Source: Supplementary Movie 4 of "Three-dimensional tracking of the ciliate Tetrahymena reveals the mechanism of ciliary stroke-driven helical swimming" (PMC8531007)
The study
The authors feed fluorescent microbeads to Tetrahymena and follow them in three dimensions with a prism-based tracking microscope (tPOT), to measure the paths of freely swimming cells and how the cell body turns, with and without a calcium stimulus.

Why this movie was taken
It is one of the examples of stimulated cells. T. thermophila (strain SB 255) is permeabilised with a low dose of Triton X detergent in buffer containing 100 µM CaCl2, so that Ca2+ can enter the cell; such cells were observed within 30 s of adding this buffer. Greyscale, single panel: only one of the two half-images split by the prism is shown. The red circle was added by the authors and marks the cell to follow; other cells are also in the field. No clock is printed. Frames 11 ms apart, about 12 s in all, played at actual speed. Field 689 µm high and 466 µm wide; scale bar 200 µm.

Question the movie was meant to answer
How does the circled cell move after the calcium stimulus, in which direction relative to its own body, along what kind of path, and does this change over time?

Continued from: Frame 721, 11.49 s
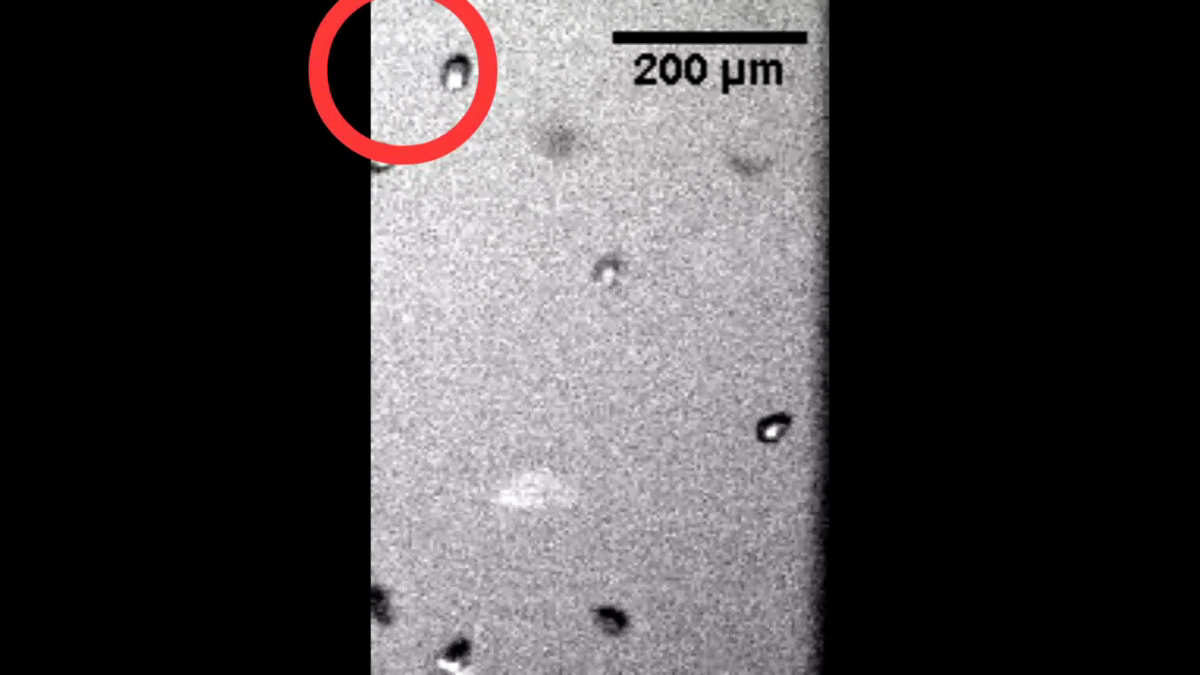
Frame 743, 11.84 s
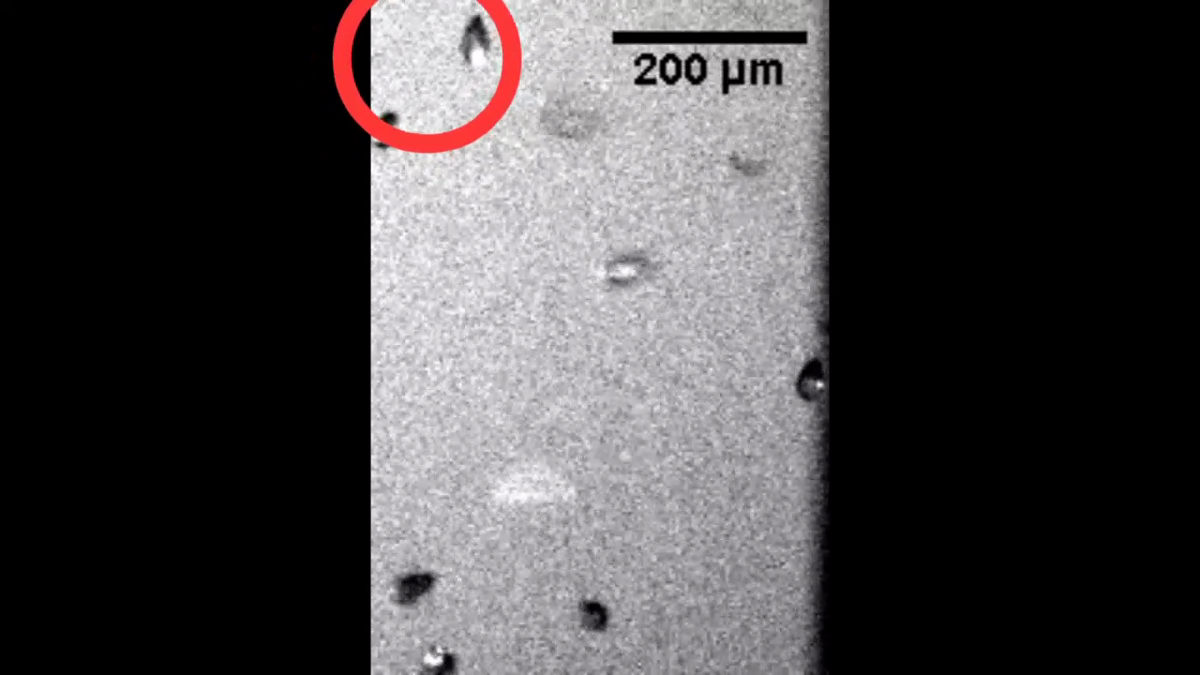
The circled cell swims forward out of its turn, so the near-stop around 11.31 s was not a lasting loss of ciliary drive. It covers about 37 µm in 0.35 s, dark end first, mostly at 90 to 115 µm/s, while lengthening from roughly 36 to 51 µm as it tips back toward the image plane. Its tapered front leans one way by 11.66 s, then swings back about 20°, and the path bends the same way but stays oblique to the axis. Tilted thrust on a wide helix would do this.

Near the record's end, the early bright-end-first gyration, probably backing up, has thus given way to forward swimming on a wide helix, with one turn every 1.2 to 1.3 s. A helix is the normal path of this cell; what stays abnormal is its low speed. Falling ciliary Ca2+ is a probable cause of the change, but it is unmeasured.

The far-side neighbour runs faster, about 150 to 175 µm/s, while the central cell travels only some 19 µm and the lowest one mainly swings around, so recovery still differs between cells.

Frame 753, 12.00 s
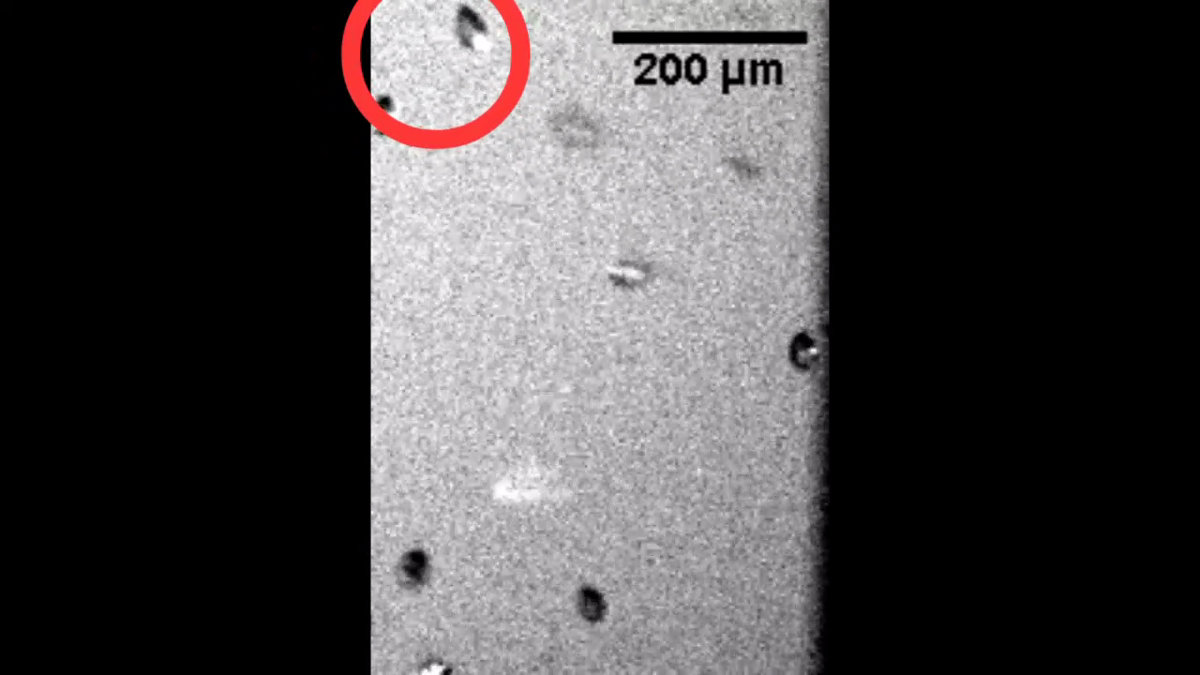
The circled cell is still swimming forward while its body turns, so the record ends with working ciliary drive on a helical path, but at well below normal speed. It advances about 13 µm in 0.16 s, dark end first, or roughly 80 to 90 µm/s. Its axis swings about 25° while its length stays near 50 µm, so this turn lies mostly near the image plane. The two ends shift sideways in opposite directions as both move forward: thrust and turning torque act together, as on the helix of the previous turns.

Several neighbours move the same general way at different speeds, the far-side one at about 190 µm/s, but the lowest cell leaves the opposite way and the blurred cells barely shift. Uniform flow is therefore unlikely.

Over 12 s, then, the cell goes from slow, bright-end-first gyration, probably backing up, through a switch near 4.3 s, to forward swimming on a wider, slower-turning helix. Falling ciliary Ca2+ could explain this partial recovery, but neither Ca2+ nor the mouth was seen.

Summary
Tetrahymena swims with rows of cilia whose slightly oblique power strokes push the cell forward and roll it along a helix, at about 400 µm/s (PMC12517402). In ciliates, a rise in ciliary Ca2+ turns those strokes toward the front, so the cell backs up.

From 0 to about 3.6 s the circled cell gyrated about its middle and advanced bright end first, slowing from about 65 to 30 µm/s while each turn lengthened from 0.4 to 0.6 s. Its motion along its own axis passed through zero near 4.3 s. From about 4.5 s it swam dark end first, looped through more than half a turn by 5.9 s, and from about 7 s followed a wide helix of one turn every 1.2 to 1.3 s until 12.0 s, mostly at 80 to 140 µm/s. The near-stops at 6.6 and 11.3 s came when the body was seen nearly end-on, so they need no loss of drive. The tapered dark end is probably the front, so this looks like backing up followed by partial recovery, perhaps as ciliary Ca2+ fell.

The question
The cell first moves bright end first, probably backward, on a slow and nearly straight path, really a very narrow helix, while its axis sweeps a cone (0.00 to 3.61 s). It switches at 4.1 to 4.7 s, and then swims dark end first, probably forward, on a helix swinging roughly 15 to 20 µm to each side and advancing about 80 µm per turn in projection (clearest from 7.63 to 11.84 s). The movie's own description agrees: backward, then forward, both on right-handed helices.

The change over time is clear. Handedness cannot be read from this single projection, and front and rear are inferred from the taper because the mouth is never resolved. A blurred body drifting at about 17 µm/s means part of the early advance could be flow; the dark upper object never moves and says nothing about flow. Without this cell's own unstimulated baseline or a Ca2+ signal, Ca2+ cannot be shown to be the cause. An unstimulated cell in a companion movie made about 240 µm/s net in projection, so forward speed had not fully recovered here.

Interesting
1. The gyration slowed steadily through the switch: about 0.4 s per turn until 1.8 s, 0.5 s by 3 s, 0.6 s by 3.5 s, 0.8 to 0.9 s at 4 to 4.7 s. Backing speed fell with it and passed smoothly through zero. In a Paramecium model, intermediate Ca2+ makes the cell spin faster at the turn (PMC9946239); this cell shows no such speeding up. I am fairly sure of the slowing, unsure of its cause. High-speed imaging of cilia at front and rear through the switch would test whether the stroke rotates gradually or beating itself weakens.

2. The cell regained forward swimming with detergent and external Ca2+ presumably still present. Its membrane may still hold enough integrity to pump Ca2+ out, or the ciliary response may adapt. Another stimulated cell of the study is described as switching back and forth twice, which suggests fluctuating Ca2+ rather than simple rundown. I am fairly sure of the switch, but these explanations are guesses. A ciliary Ca2+ indicator, Ca2+-pump inhibitors, and fully permeabilised cells at clamped Ca2+ and ATP would separate them.

3. Neighbours differed: some gyrated almost in place while others ran, one at up to 190 µm/s. Detergent entry or Ca2+ handling may vary between cells. I am fairly sure of the difference, unsure of the reason. Tracking many cells in 3D with a permeability dye and Ca2+ indicator would test it.

